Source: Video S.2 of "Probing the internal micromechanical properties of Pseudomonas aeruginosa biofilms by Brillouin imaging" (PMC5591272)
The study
The authors grow living biofilms of gfp-tagged P. aeruginosa PAO1 in a flow cell under constant medium flow and use Brillouin microscopy, a label-free optical method, to map stiffness inside individual colonies, alongside widefield and fluorescence imaging.

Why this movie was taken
It accompanies the stiffness maps with a direct view of the bacteria in a colony. It appears to be a single-panel, greyscale transmitted-light (widefield) view; no fluorescence or Brillouin signal seems to be shown, so grey levels do not report a marker. The microscope used a 100x oil-immersion objective. The first and last frames look different in focus; whether the focal depth was changed on purpose is not stated. Small dark specks sit at the same positions in both frames and are not identified by the paper. Colonies in the study were imaged 36 to 120 h after inoculation; the age of this one, the frame interval and the scale are not given.

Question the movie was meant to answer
Are the bacteria in the colony still or moving, in what way, and does this differ between regions or focal levels?

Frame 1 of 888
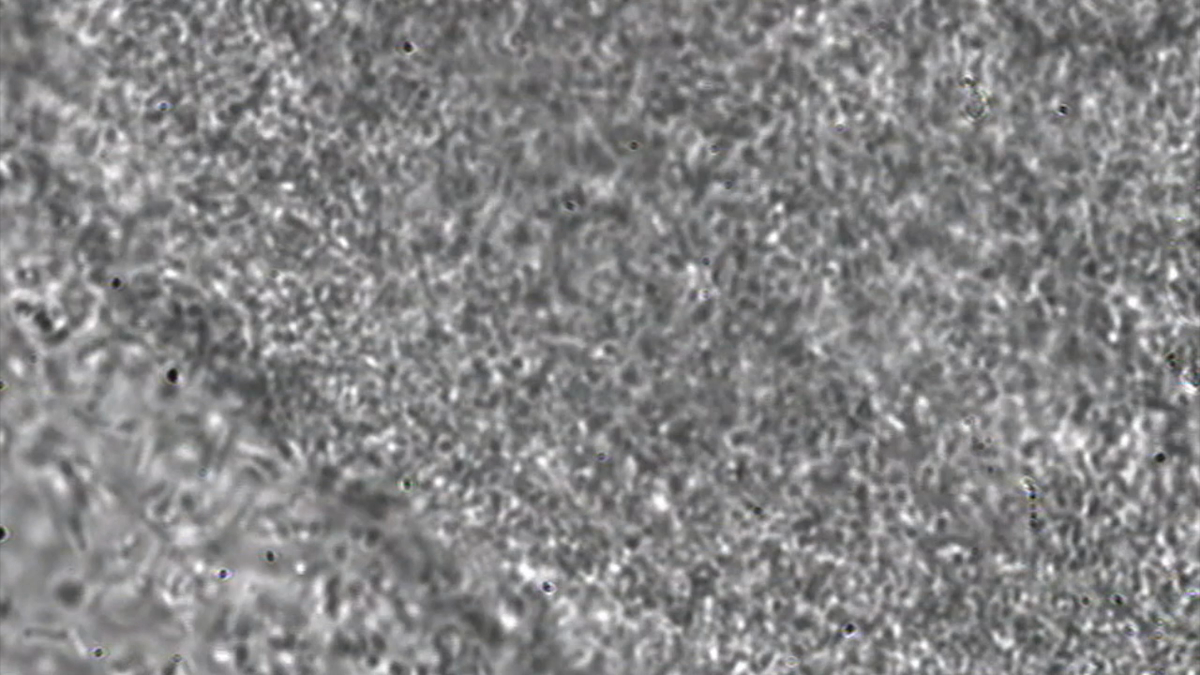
Pseudomonas aeruginosa is building a surface colony here: rod-shaped cells a micrometre or two long divide and hold themselves together in a self-made matrix. In PAO1 that matrix is known from other work to consist largely of the polysaccharides Psl and Pel, extracellular DNA and proteins, while flowing medium brings nutrients and carries off loose cells. Each cell can have a polar flagellum for swimming and type IV pili for twitching along surfaces, so whether it moves depends on those motors being active and on how tightly matrix and neighbours confine it. The movie tests that confinement directly, by asking which cells are held and which are free, complementing the stiffness maps.

At this moment the colony fills most of the field as a crowded mass, its cells refracting light into a fine grain in which few whole rods can be traced, probably because many lie tilted or overlap in depth. Beyond an irregular, darker margin, cells are sparser, and some show as separate elongated rods lying roughly flat, with smooth gaps that are probably medium or cell-poor matrix. This margin may be the colony's edge or an internal cavity. One frame cannot show whether either population is moving.

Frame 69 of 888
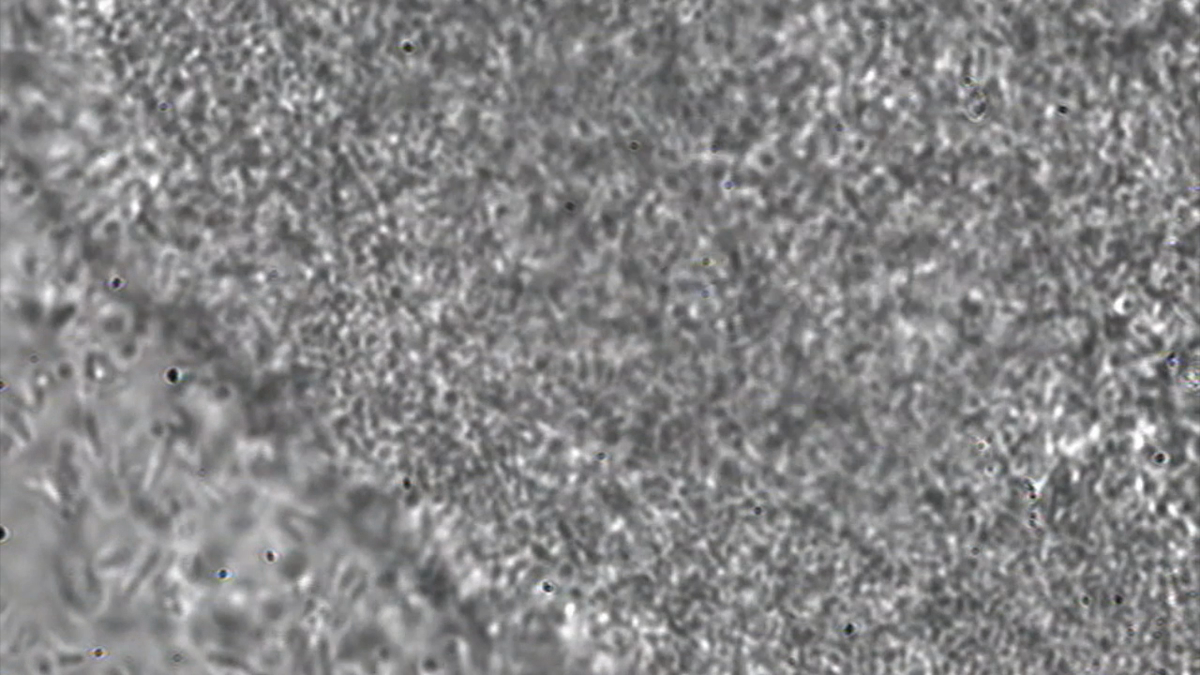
Most bacteria in the dense mass are held in place by their neighbours and probably by matrix, while one patch deep inside the colony contains cells that move. Across most of the interior the cell pattern stays nearly fixed for many frames, then is replaced everywhere at once in short bursts. Independent cell movement would not be synchronised across the colony, so these bursts are probably steps in focal depth that bring new layers of immobile cells into view.

The deep patch behaves differently. Between focal steps its cells shift and turn while those around it stay put: over frames 9 to 25 the pattern there largely changes (correlation 0.45), whereas nearer the edge it is kept (0.8 or more). No shared direction appears, so bulk flow is an unlikely cause. Flagellar swimming in a crowded, matrix-poor space would fit, as would twitching or passive jostling in a softer one.

Outside the margin many scattered rods also keep their places for tens of frames, probably attached to the glass, while others turn or pass out of focus. The colony's outline does not advance.

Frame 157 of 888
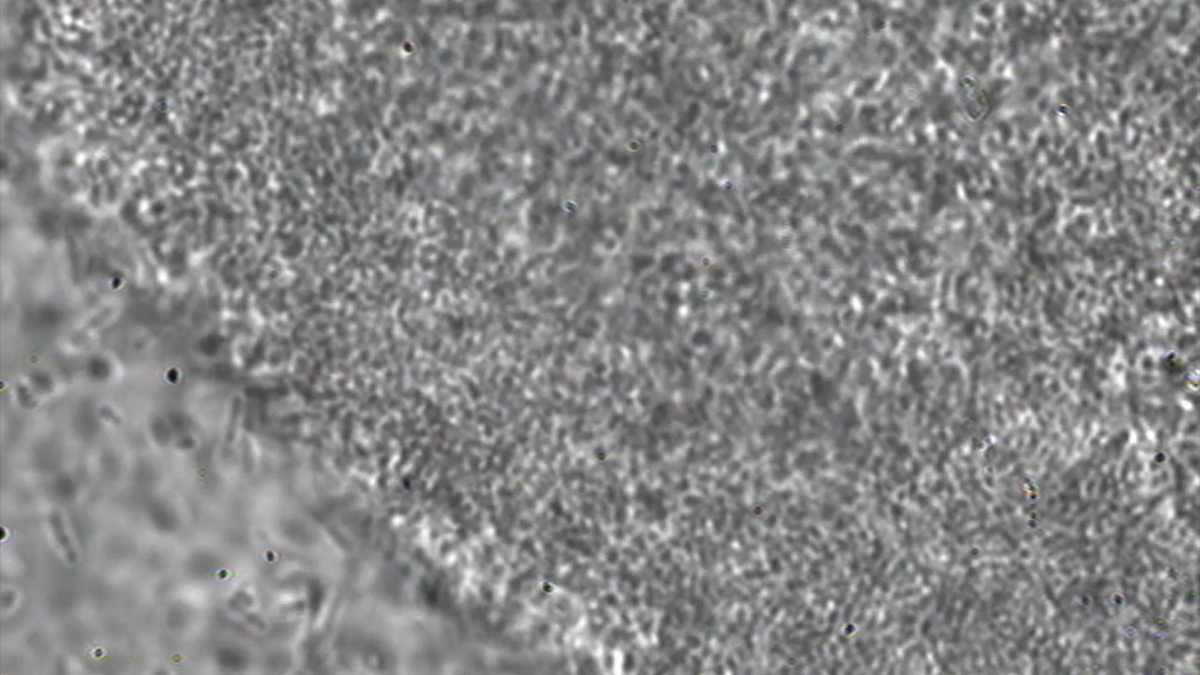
A patch of moving bacteria now stands out inside a colony whose other cells are immobile. When the focal level rests, around frames 81 to 97 and 111 to 127, the cells near the edge and on the edge side of the patch keep their arrangement (correlation about 0.8), while those in the patch largely lose theirs (0.25 to 0.37). The boundary is sharp, only a few cells wide. Immobile cells therefore form a wall around a mobile population well inside the margin.

This resembles mature PAO1 microcolonies in which swimming cells occupy a Psl-poor cavity at the lower centre, enclosed by an immobile wall rich in Psl (PMC2654510). Whether the matrix is thin here, and whether these cells swim, twitch or are only loosely packed, the movie does not show.

Outside the margin, some rods can be followed for tens of frames with little displacement, so they are probably attached to the glass. Later the space looks smoother, with fewer cells in focus, and the bright patch at the far side fades over the same period. A shift in focal depth explains both better than dispersal.

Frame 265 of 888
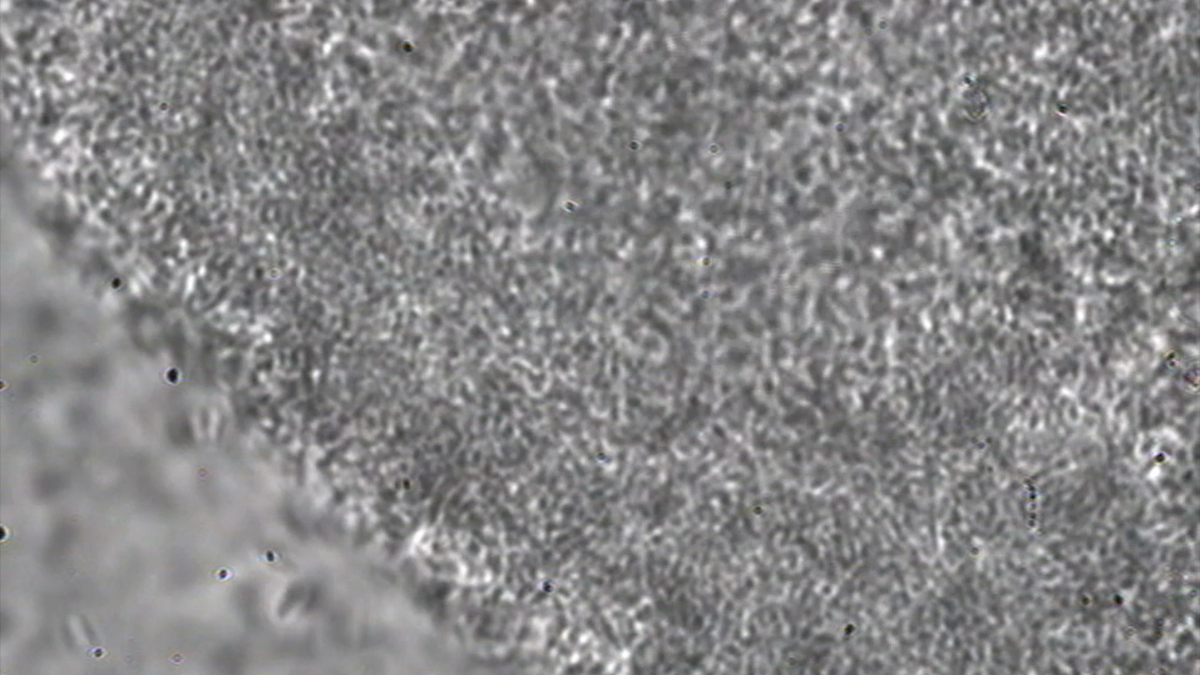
The bacteria divide clearly into a moving core and a stationary surrounding mass. From about frame 217 to 237 the focal level hardly changes, giving the cleanest comparison: the surrounding cells keep their pattern almost perfectly over 20 frames (correlation above 0.9), while in the core it falls to about 0.36. The core is some six or seven cell lengths across and joins a second moving lobe that runs out of the field. Its cells turn and shift by fractions of a cell length from moment to moment, with no net drift. Some stay near one spot as others change places, so they are crowded rather than swimming freely over long paths.

In older PAO1 microcolonies, swimming cells in a central cavity accompany seeding dispersal (PMC2654510). The core could be such a stage, but no cell is seen breaking through the surrounding mass.

Outside, a rod-like pair beside the margin and a rod farther along it stay nearly in place over the last moments, probably attached. A few cells farther out creep along the colony's edge in one direction, which suggests slow fluid flow. The margin looks straighter, probably because the focal level is changing.

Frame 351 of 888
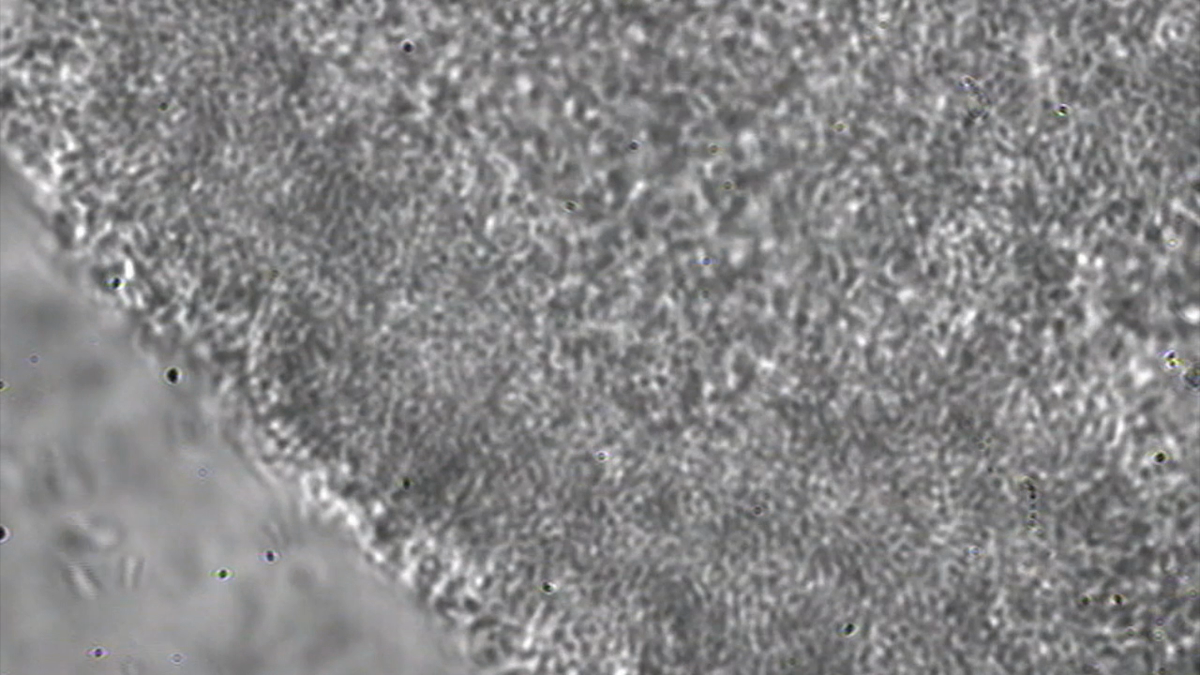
The moving core slips out of view while the surrounding cells remain held. Until about frame 300 its bacteria still shift between focal steps as the rest of the interior stays fixed. By 320 to 340 the focal level has changed in quick steps, and the same region turns over little more than its neighbours. The focus has probably passed above most of the mobile population into a layer of packed, stationary cells. A halt in the cells' own movement would be an alternative, but the simultaneous focal steps make it less likely.

Outside the margin, the rod-like pair close to the edge stays in place well into this period, probably anchored, then fades. Cells farther out drift together along the edge, at first about one cell length in 20 to 40 frames and later faster. Their shared direction favours medium flowing past the colony over independent swimming. The difference from the anchored pair fits cells on or near a surface being held while those in open fluid are carried.

The margin becomes crisper and lined with bright cells, again more likely a change of level than growth or detachment.

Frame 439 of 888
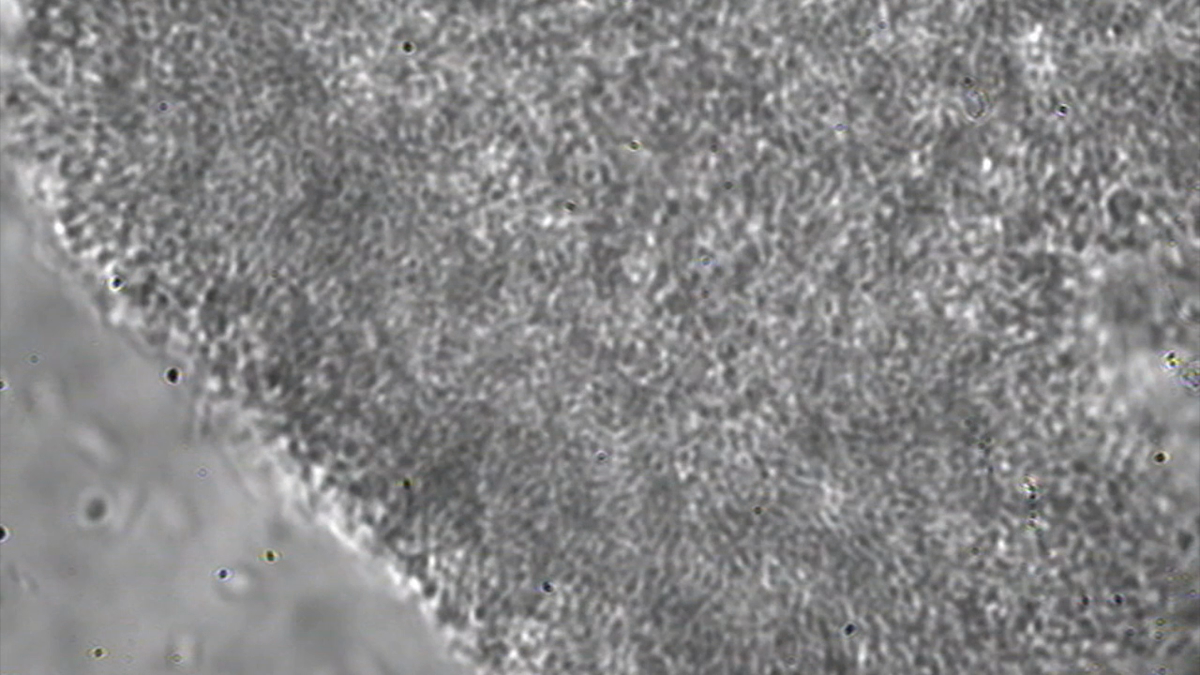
Medium flow carries loose cells past the colony, then nearly stops, while the colony itself does not move with it. Most cells outside drift in the same direction along the edge until about frame 433, covering a cell length in roughly 10 to 25 frames. They then come almost to rest together. The round form that looks fixed at the end, possibly a cell seen end-on, had been drifting too, so it halted with the fluid and is not evidence of attachment. One rod close to the margin stays put for tens of frames while others pass, and is probably held.

Inside, cells are stationary when the focal level rests, notably around 391 to 407, and the pattern is replaced throughout at each focal step. The rods briefly seen side by side were therefore probably lost as the focus moved on, rather than by exchanging places. Only faint extra turnover remains near the former moving core, which fits immobile cells lying over it.

A smoother pocket becomes clearer at the far side of the colony. It may be a fluid-filled notch or cavity that this level cuts across; newly forming space is less likely.

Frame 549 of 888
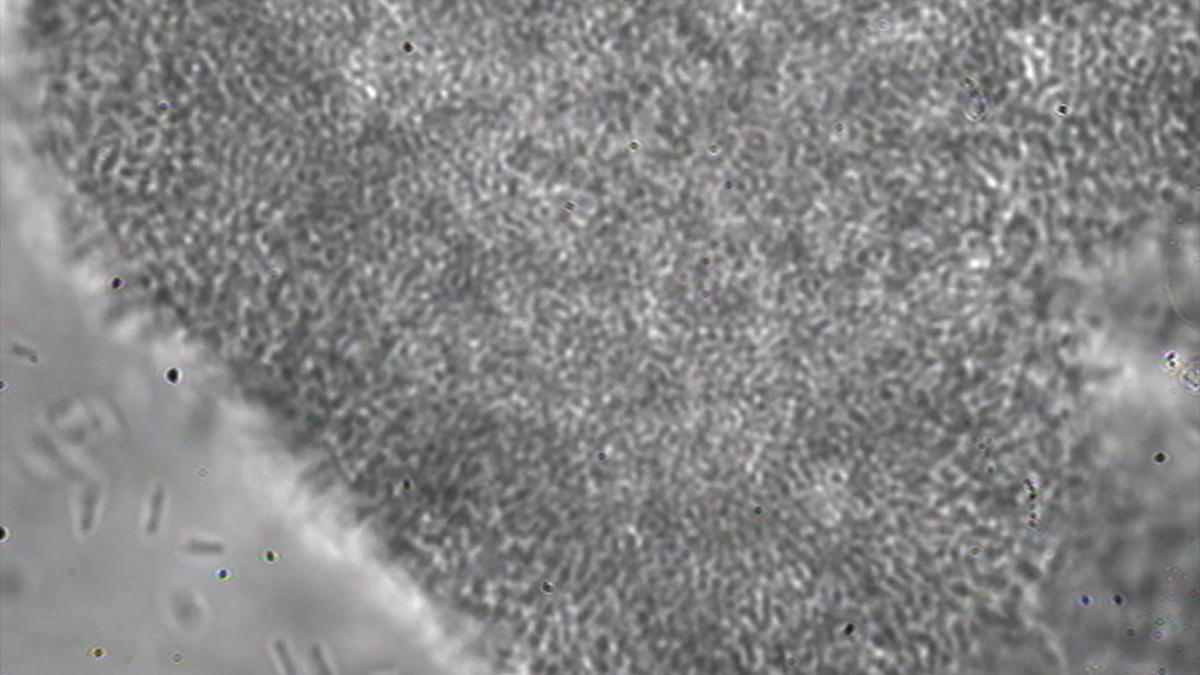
Loose bacteria outside the colony hang in almost still fluid and creep back together by about a cell length before turning forward again. Two near-parallel rods and a third lying crosswise keep their spacing roughly, turn slightly, and sharpen from pale blurs to dark cells as the focal level reaches them. From about 437 they move slowly opposite to the earlier drift. By the last few moments the near-parallel rods are moving forward along the edge once more. Cells fixed to a surface would not shift together in this way, and independent swimmers would not share a direction. They are probably suspended cells carried by a flow that stalls, slightly reverses and restarts; the cause, perhaps the pump or a pressure change, is not shown.

The colony does not follow this movement. Its interior cells stay fixed between focal steps, as around 459 to 475, so matrix and packing probably shield them from the flow. The interior no longer shows a separately moving core.

The edge softens, its bright clusters dissolve, and sharp texture recedes slightly from the margin and the far pocket. The focus is probably moving through a colony whose outline varies with depth; this need not mean cells are leaving.

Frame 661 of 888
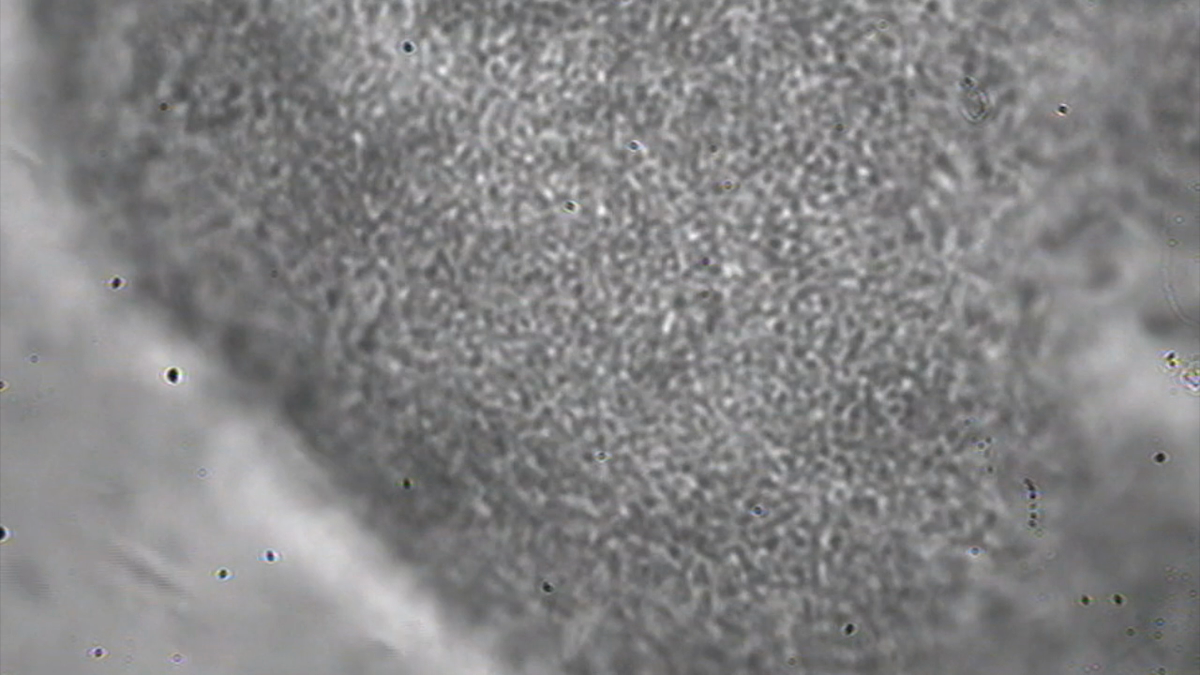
The bacteria outside the colony are carried along its edge by strengthening flow while the dense mass stays in place. The near-parallel rods and their crosswise neighbour slide together, turning as they go, and a second loose group follows the same course. At first they cover a cell length in roughly 13 to 20 frames; by about frame 645 passing cells do so in about four, and the last appear as streaks along the margin, probably blurred by speed. Shared direction and smooth acceleration favour transport by medium over independent swimming or twitching.

Single groups speed up while they can still be followed, so the flow itself is probably recovering. A rising focus, sampling faster fluid farther from the glass, could add to the increase.

Meanwhile the colony's outer cells blur and sharp grain contracts toward its centre, as expected if the focus is rising through a domed colony. Inside, the pattern is replaced in synchronised steps with no drift and hardly changes in the pauses between them. The cells there are therefore held, with matrix and crowding probably sheltering them from a current that carries neighbours only a few cell lengths away.

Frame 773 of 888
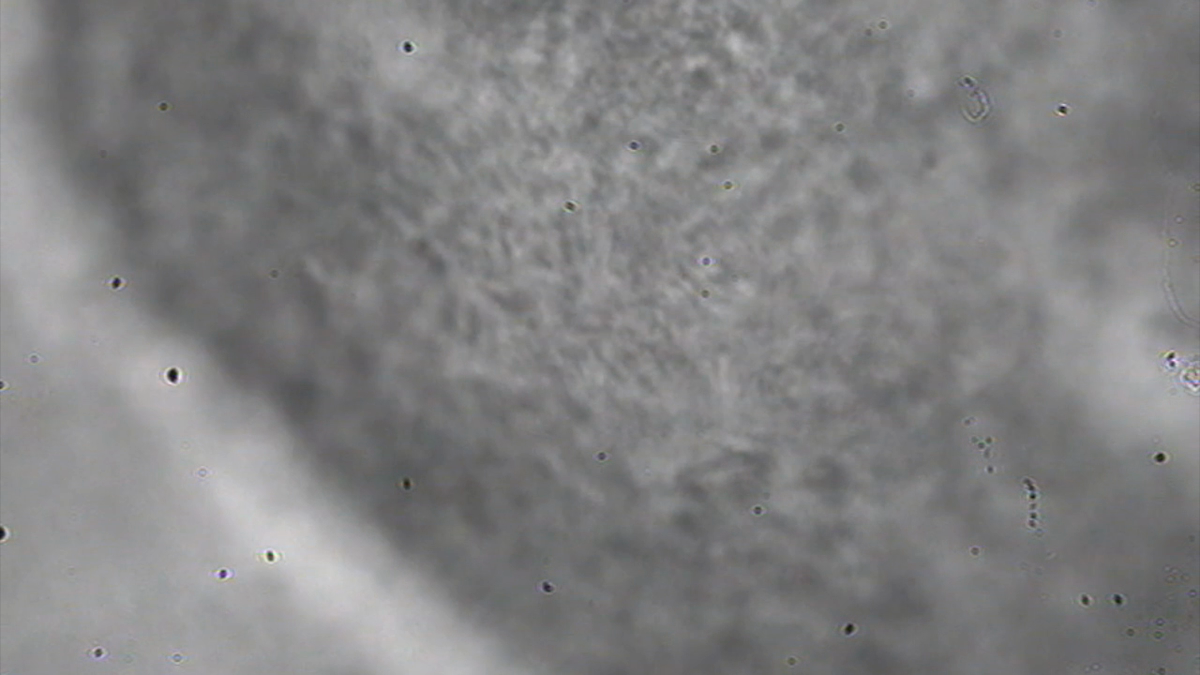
The colony probably narrows toward its top, and this interval seems to pass through its upper layers. Sharp cell texture is lost first near the edge and around the far pocket, then across most of the interior, while the blurred outline barely moves. Mass dispersal would be expected to erode that outline, so a continuing focal shift is the better explanation, though its direction is not stated.

From about frame 697 to 711 the focal level rests and the interior is essentially frozen: its cells keep the same pattern throughout, with no moving core. The later replacement of that pattern comes with the loss of focus. As it fades, the dotted grain gives way to faint, elongated strokes, many roughly parallel to their neighbours, in the central and lower interior. Bacteria near the upper surface may lie flatter than those beneath, but defocus could also draw out their shapes.

Outside, cells still pass along the edge in the same direction as before, as soft shadows or streaks. They are faster than in the preceding interval, covering a cell length in about three frames near 680 to 690, then become rare. The current continues past the stationary colony, with fewer cells in focus to reveal it.

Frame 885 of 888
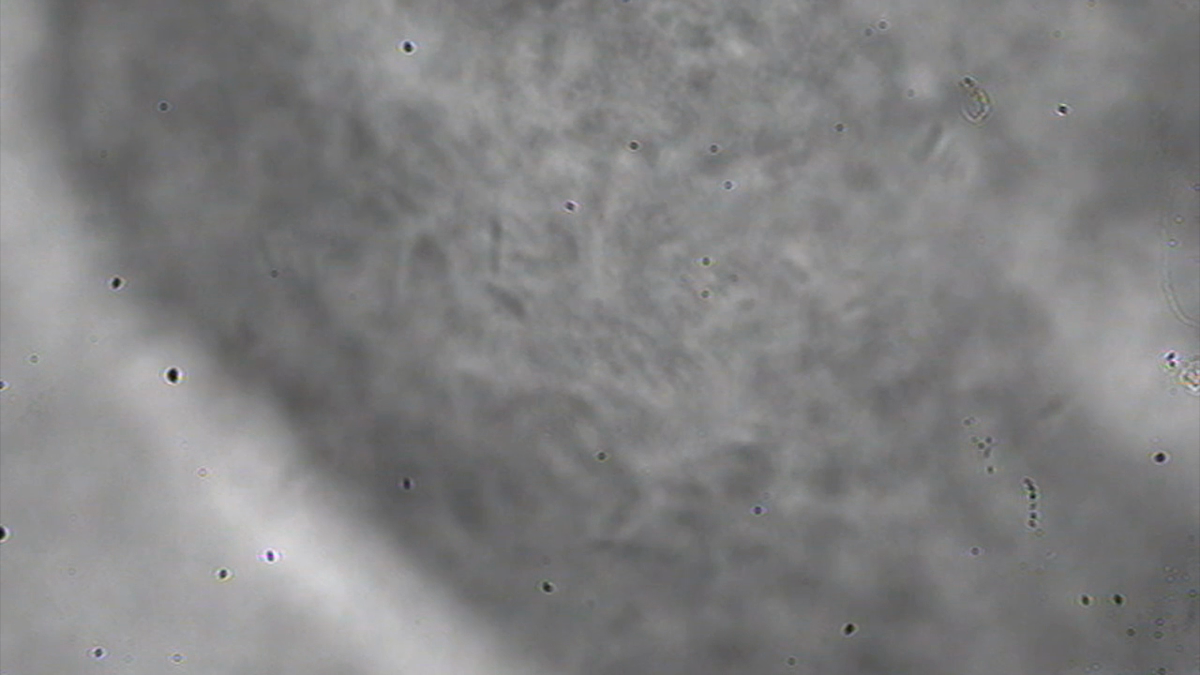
Most bacteria in the colony's upper interior are held in place, while a few rods toward the far pocket rock within small spaces. Fine texture fades until about frame 795, probably as focus leaves the denser layer, then the view becomes nearly steady. After that an oblique dark rod near the centre keeps its position and angle to the end. An upright rod joins it in focus from about 845, and the parallel strokes below them remain recognisable. This steadiness lasts about 90 frames, long enough to indicate confinement by matrix and close packing, though growth arrest or idle motors cannot be seen.

Toward the pocket, one rod stays for some 25 frames while changing its angle, then disappears. Another comes into view close by and turns through a large angle without travelling far. An elongated form beside the pocket also varies in angle and contrast. These cells are probably loosely held in softer or more fluid surroundings, jostling passively or driven by their own motors. Some may instead be successive visitors.

Mobility at this level is therefore patchy, confined to isolated cells rather than a continuous moving region. The outline still shows no dispersal.

